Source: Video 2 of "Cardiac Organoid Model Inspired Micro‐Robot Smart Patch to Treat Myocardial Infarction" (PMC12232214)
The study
The authors expose human cardiac organoids (HCOs) to low oxygen and low pH to imitate tissue after a heart attack, and test whether eggshell microparticles (calcium carbonate) combined with exosomes change the outcome.

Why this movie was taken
It is the untreated acidic-medium (AM) condition; companion movies show organoids in maintenance medium and in AM with particles plus exosomes. The opening frame is labelled "20% O2-Normal" and the closing frame "0% O2-AM-1h", so it appears to join a recording under normal conditions to one after 1 h in AM without oxygen. AM is glucose in saline, adjusted to about pH 5.75. The dark body is one HCO; the images look like plain transmitted light, with no fluorescent marker described. Scale bar 500 µm. A stopwatch at lower left reads 00:00.00 in the first frame and 00:59.64 in the last; it probably restarts between the parts, but this is unsure, as is whether both parts show the same organoid.

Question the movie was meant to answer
How does the beating of the organoid compare between normal conditions and after 1 h in hypoxic acidic medium?

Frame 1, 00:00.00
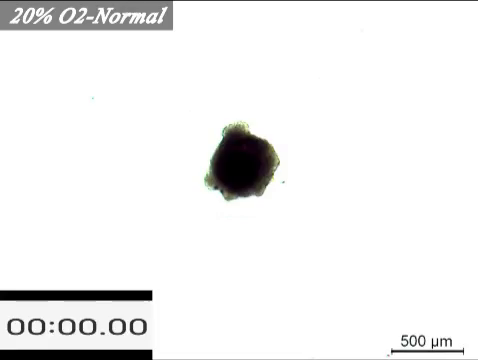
This human cardiac organoid is a ball of cells about half a millimetre across, in which cardiomyocytes are packed with supporting cells (in such organoids usually fibroblasts and endothelial cells, though nothing here identifies them). The cardiomyocytes are expected to beat without a nerve supply: some depolarise spontaneously, gap junctions pass the action potential on, and calcium entry triggers further release from the sarcoplasmic reticulum. Calcium binding to troponin lets myosin pull on actin, and pumping calcium away allows relaxation. Beating needs a steady ATP supply from mitochondria and glycolysis; cardiomyocytes made from human stem cells are usually fetal-like and lean on glycolysis more than adult heart muscle does (PMC6481709).

The experiment will attack that chain twice. Without oxygen, oxidative ATP production stops; at about pH 5.75, protons should slow glycolysis, weaken calcium binding to troponin and impair channels and gap junctions. With no blood vessels perfusing it, the organoid's interior depends on diffusion and is probably the most vulnerable part.

At the start, in 20% oxygen, the organoid is compact and cohesive. Its centre is thick enough to block the light, while thinner, translucent lobes of cells bulge from the edge, with very little loose material around it. A single frame cannot show whether it is contracting; the lobes and outline should reveal that as they move.

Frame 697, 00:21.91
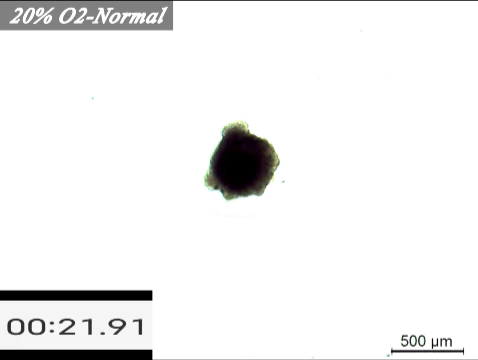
The organoid is beating in 20% oxygen. Again and again one flank, the side carrying the smaller rim lobe, is pulled inward by about 2 to 4 µm and has returned by the next view or two, a third of a second apart, with the tissue sitting still between pulls. That is the signature of a twitch: calcium reaches troponin, myosin shortens the cells, and calcium is then cleared so they lengthen again. At least 14 such pulls occur in these 22 s, some less than a second apart and others separated by pauses of 2 to 4 s, so the rhythm is irregular; twitches falling between views would add to the count.

The pull is small, under 1% of the organoid's width, and strongest on that flank, while the opposite side moves little or is nudged outward. Contractile muscle is therefore probably unevenly distributed, or the thick core and supporting cells hold the rest stiff. A nearby speck in the medium does not follow the movement, so this is the tissue, not a shaking stage.

The organoid always comes back to the same size, with no contracture, swelling or cell loss.

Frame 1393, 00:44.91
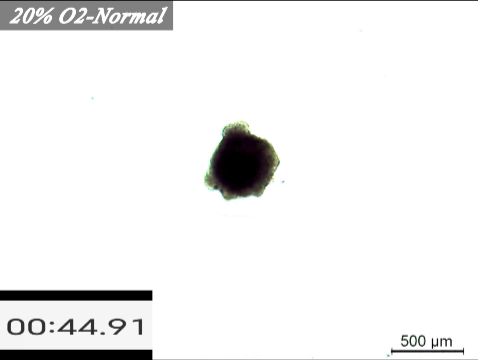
The organoid keeps beating through these 23 s in 20% oxygen. The same flank is drawn inward at least 19 times, by about 1.5 to 4 µm and occasionally more, and relaxes fully each time, so oxygen, fuel and calcium cycling are still supporting repeated contraction. The pulls come somewhat closer together than before but remain irregular, single or in close pairs with pauses of about 1 to 3 s. Such a rhythm could come from a pacemaker region firing unevenly, or from impulses that do not always spread through the whole ball; the movement alone cannot tell these apart.

The amplitude varies from twitch to twitch, partly because views a third of a second apart catch some near their peak and others on the way up or down. The resting outline is unchanged, with the dense core and attached lobes in place and no cells shed. The return to the same resting shape after each twitch is what is expected when the sarcoplasmic reticulum pump and the sodium-calcium exchanger clear calcium and myosin lets go of actin.

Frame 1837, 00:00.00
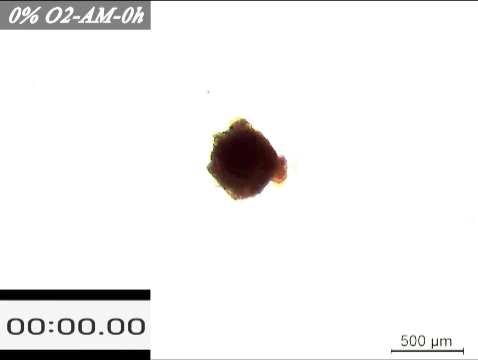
The organoid beat right up to the end of its minute in 20% oxygen, with at least 12 more inward pulls in the last 15 s, making at least 45 in the minute. The cardiomyocytes now face the first moments of the insult: a new recording labelled 0% O2-AM-0h has begun and the stopwatch has restarted, so the movie has a middle stage before the 1 h endpoint.

At the onset of AM, the tissue is still a cohesive ball of about the same size, with lobes attached and no clear cell shedding. The lobes lie elsewhere on the rim, but the whole outline matches the earlier one closely once turned by about a third of a turn (roughly 115°), so this is very probably the same organoid, rotated during the medium change and lying on the same side. The altered tint and contrast probably reflect the medium or illumination, not cell death.

Acid and oxygen loss should affect surface cells first, the core slightly later. If AM is plain glucose-saline, missing calcium and potassium would also disturb excitation and contraction, independently of pH. One view cannot show whether beating persists.

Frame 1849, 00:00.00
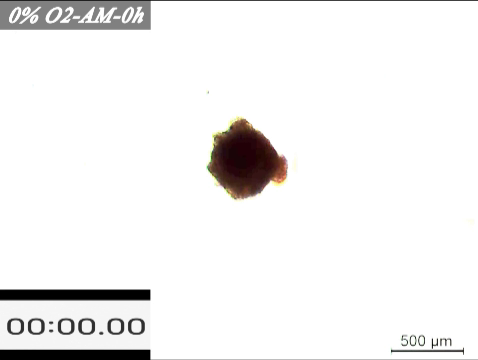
The organoid is already moving in this first fraction of a second of the acid recording. The stopwatch still reads zero, yet parts of the rim shift by up to about 2 µm within a third of a second, while the outline, dense core and attached lobes stay as they were. So short a stretch cannot say whether this is a twitch or the whole ball rocking in freshly changed medium.

The view does give a clean starting shape for the acid stage. If the medium is already free of oxygen, a ball this size would probably use up what it holds within seconds to tens of seconds; if 0h marks the start of deoxygenation, dissolved oxygen could still be feeding the mitochondria. Intracellular buffers should delay acidification of the cells, and phosphocreatine could briefly maintain ATP, so an early loss of beating would not by itself mean the cells had run out of energy; acid or altered ions at the surface could stop it first.

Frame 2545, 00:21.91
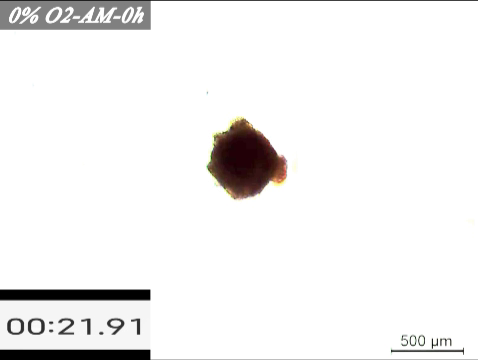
The organoid keeps moving through the first 22 s of the acid recording, so the insult has not silenced it at once. The whole ball sways to and fro by about 3 to 4 µm and its rim shifts from view to view more than it did in 20% oxygen. About half of the motion is the body moving as one piece; patches of rim also move with their neighbours beyond that, as contracting regions would. A speck in the medium does not follow, which argues against a shaking stage.

The likeliest reading is that cardiomyocytes are still contracting and rock an organoid resting loosely on the dish, but currents left by the medium change could add to the sway. The still pauses that separated twitches in 20% oxygen are missing. Faster or less coordinated beats would do this, yet three views a second cannot resolve them, so no rate can be given.

Continued movement fits the early stage of the insult. Outside acid must first overcome intracellular buffering before protons reach troponin. Rigor contracture needs severe ATP depletion and swelling needs failing ion pumps, which usually take minutes or longer in other heart preparations; neither appears, and no cells are shed.

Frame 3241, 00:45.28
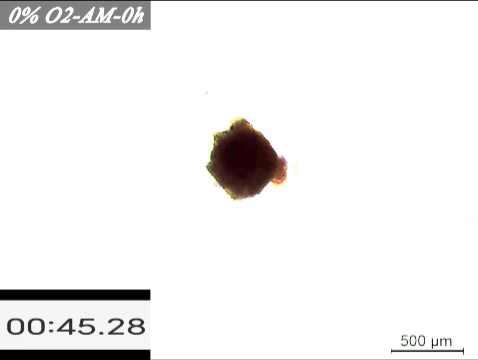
The organoid is still moving between 22 and 45 s of the acid recording, with no sign of slowing. It sways by about 4 to 5 µm, at least as much as in the first 22 s, and patches of its rim continue to shift with their neighbours. Contraction is therefore probably persisting, although the sway of the whole ball cannot be cleanly separated from movement of the medium, and no beat rate or force can be read from it.

If the cardiomyocytes are contracting, enough calcium is still reaching troponin and enough ATP is still reaching myosin and the calcium pumps, from remaining oxygen, phosphocreatine or glycolysis; the movie measures none of these. Protons that enter the cells should weaken this: in heart muscle, acid reduces force mainly by lowering the calcium sensitivity of the contractile proteins (PMC12467537). That weakening is not evident yet.

The dense core, rim and side lobe keep the same resting outline, with no cells shed and no lasting shortening or swelling, so cell attachments and volume control have not visibly failed.

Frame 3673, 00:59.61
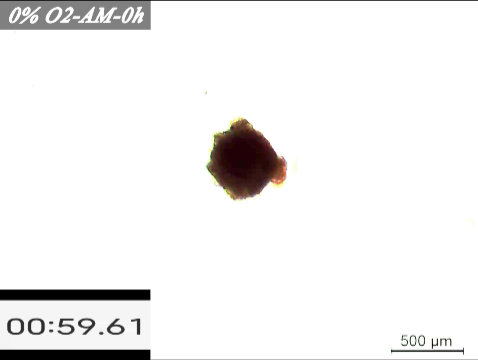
The organoid is still moving up to the end of the first recorded minute in acid. Between 45 s and almost 60 s the ball sways by about 3.5 to 4 µm and its rim shifts nearly as much from view to view as before, so whatever drives the movement, probably continuing contraction, has not faded within a minute. Its core, rim and side lobe keep the same resting outline and no cells detach, so adhesion and volume control survive without visible failure.

Cardiomyocytes derived from human stem cells usually have a fetal-like metabolism that suits them to low oxygen: in other cultures, such immature cells showed no added cell death and still beat after 1 to 4 h of hypoxia followed by reoxygenation (PMC6481709). With glucose in AM, these might also tolerate oxygen loss alone fairly well, but acid that slows glycolytic enzymes such as phosphofructokinase would threaten that backup too. This makes the combination probably harsher than either stress alone, though intracellular buffering should delay the effect. This minute, with its motion and its unchanged resting shape, is the reference for what an hour of exposure does.

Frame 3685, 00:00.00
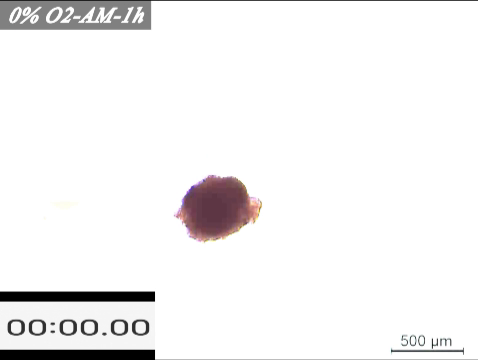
After a cut of about an hour in oxygen-free acid, the organoid is still one cohesive body. Something still binds the cells together, whether working junctions or only the extracellular matrix around injured or dead ones, and there is no obvious disintegration or cloud of shed cells. It is not visibly swollen either. The dense body measures about 495 by 420 µm, against about 490 by 460 µm at the start of the acid, and with the pale, ragged lobes at its opposite ends it spans almost 600 µm.

The projected area is about 10% less than at the start of the acid but only about 4% less than in 20% oxygen. Brighter exposure, which also explains the paler core, eats into the translucent rim. The outline no longer matches the earlier one by a simple turn, so the organoid has either rolled onto another side or is a different one. Shrinkage from rigor or water loss is therefore not established.

Cohesion does not mean health. In other hearts, acidosis suppresses contraction but also restrains opening of the mitochondrial pore (PMC3839119), delaying overt death. Silent or dying cardiomyocytes could thus remain in place, and this first view cannot show whether they still beat.

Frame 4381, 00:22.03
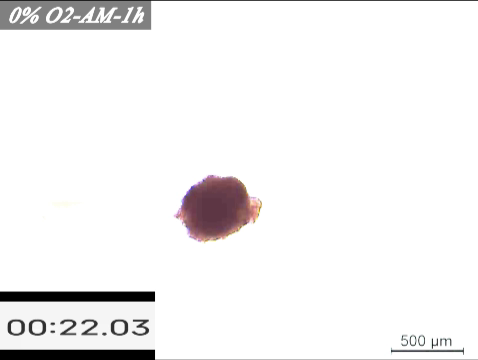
The organoid has stopped beating visibly. Over these 22 s, an hour into oxygen-free acid, no part of its rim makes the repeated 2 to 4 µm inward pulls seen in 20% oxygen, and the sway seen at the start of the acid is gone; the edge now holds steady to about 0.2 µm. A pull of even 1 µm would stand out at this stage, so any remaining beats must be weaker than that, or too rare and brief to be caught three times a second. Two slow shifts, at about 4 and 13 s, move the body by no more than about 1 µm with no regional pull, and look like a passing disturbance, not a twitch.

The chain from pacemaking to shortening has therefore failed somewhere. Protons could have lowered the calcium sensitivity of the contractile proteins, as acid does in other heart muscle (PMC12467537), pacemaking or conduction could have stopped, or ATP could be too low; the movie does not tell which. The core, rim and two ragged lobes keep their outline, with no cells shed and no progressive swelling or shortening, so if rigor or volume loss occurred, it was complete before this recording or is too slow to show.

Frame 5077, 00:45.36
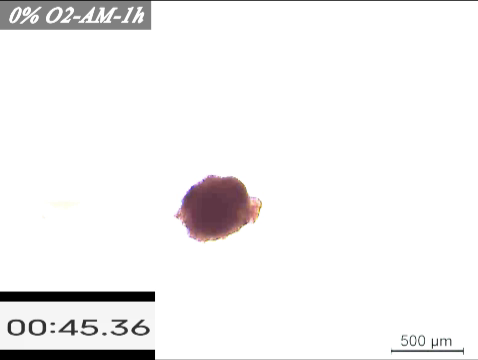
The organoid remains without visible beating over these 23 s, in its second hour without oxygen in acid. Its rim stays steady to about 0.2 µm, apart from one body-wide shift of about 1 µm near 23 s that has no regional pull and is not repeated. Its core, rim and both ragged lobes keep the same outline, and no cells detach, so any swelling, rigor or loss of cells is too slow to show here.

The silence need not mean that every cardiomyocyte has failed. Staying together mechanically does not mean staying coupled electrically: in cells made to express cardiac connexins, 5 min without oxygen and glucose cut the conductance of connexin 43 channels by about half, through acid and raised calcium inside the cells (PMC3607587). If gap junctions have closed here, single cells or small groups could still twitch without moving the rim by a readable amount. What has been lost for certain is the coordinated pull that moved a whole flank in 20% oxygen.

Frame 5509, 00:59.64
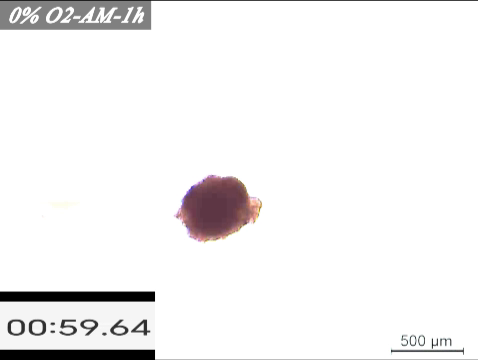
The organoid stays still for these last 14 s, so the whole recorded minute after 1 h in oxygen-free acid passes without a recognisable beat. The rim is steady to about 0.2 µm, and the core, rim and both ragged lobes keep the same outline, with no cells detaching and no progressive swelling, shortening or break-up. Against at least 45 inward pulls per minute in 20% oxygen, this is loss of visible beating without loss of structure.

Why the cardiomyocytes are silent cannot be told from shape alone. Acid block of the contractile proteins is often reversible, so such cells could beat again once pH and ions are restored, whereas cells in rigor or with ruptured membranes probably could not. In the companion recording, an organoid kept 1 h without oxygen in maintenance medium still contracts in short bursts, so oxygen loss alone does not necessarily silence this tissue; acid, or the altered salts of AM, is probably the decisive addition. Calcium carbonate could relieve the acid part by consuming protons, but it would not replace oxygen. In other hearts, very rapid return to normal pH can itself kill cardiomyocytes by opening the mitochondrial pore (PMC3839119).

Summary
The human cardiac organoid is a ball of cells without perfused vessels, supplied by diffusion. Its cardiomyocytes beat by spontaneous depolarisation, gap-junction coupling and calcium-driven contraction, paid for by ATP. Oxygen loss stops mitochondrial ATP production; acid should slow glycolysis and weaken calcium binding to troponin.

In 20% oxygen (0 to 59.6 s), the organoid beat irregularly: one flank was pulled inward by about 2 to 4 µm at least 45 times in the minute and relaxed each time. It was a cohesive body of about 520 by 540 µm, with an opaque core and translucent lobes. In the first recorded minute of oxygen-free acid (0h), the organoid, very probably the same one turned by about 115°, kept moving. It swayed by 3 to 5 µm without still pauses, probably still contracting, although rocking in the medium cannot be excluded. At 1 h (0–59.64 s), it was cohesive but still to about 0.2 µm throughout. Within each recording there was no lasting shortening, swelling or shedding.

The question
Visible beating was lost. In normal oxygen at least 45 pulls per minute were seen, a minimum because the views were a third of a second apart. After 1 h in hypoxic acidic medium none was recognisable, although pulls of 1 µm would have been detected. Weaker, very local, or rare and brief twitches could have been missed, and the 1 h view may show another side or another organoid. Motion persisted through the first minute of acid, so silence developed later, during the unrecorded hour. In companion recordings, an organoid after 1 h without oxygen in maintenance medium still beat in short bursts about 7 s apart, and one in acid with particles plus exosomes made six small movements in its minute, compatible with rare, weak twitches. This suggests that acid or the salts of AM, more than oxygen loss alone, silenced the tissue, but with one organoid per condition it is not proof.

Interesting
1. Beating is lost while structure stays. Acid block of the contractile proteins, failed pacemaking or conduction, or ATP loss could each do this. Confidence is high that visible beating is absent in this recording, low about the cause. Test: image calcium and voltage at 1 h, then restore normal medium and look for returning beats.

2. In the first minute of acid the organoid moves more than in normal oxygen and without pauses. This could be faster or less coordinated beating, or a loose ball rocking in disturbed medium. Confidence is high in the motion, low in its cause. Test: full-rate imaging of an immobilised organoid through the medium change, with beads in the medium and blebbistatin as a control.

3. Each beat in normal oxygen pulls mainly one flank, by less than 1% of the organoid's width. Muscle may be concentrated there, or the core may be stiff. Confidence is high in the asymmetry, low about its cause. Test: stain for troponin T, vimentin and CD31, and map calcium against movement. Apparent shrinkage at 1 h is not established: the dense body is about 495 by 420 µm against 490 by 460 µm at the start of acid, and orientation and exposure differ.

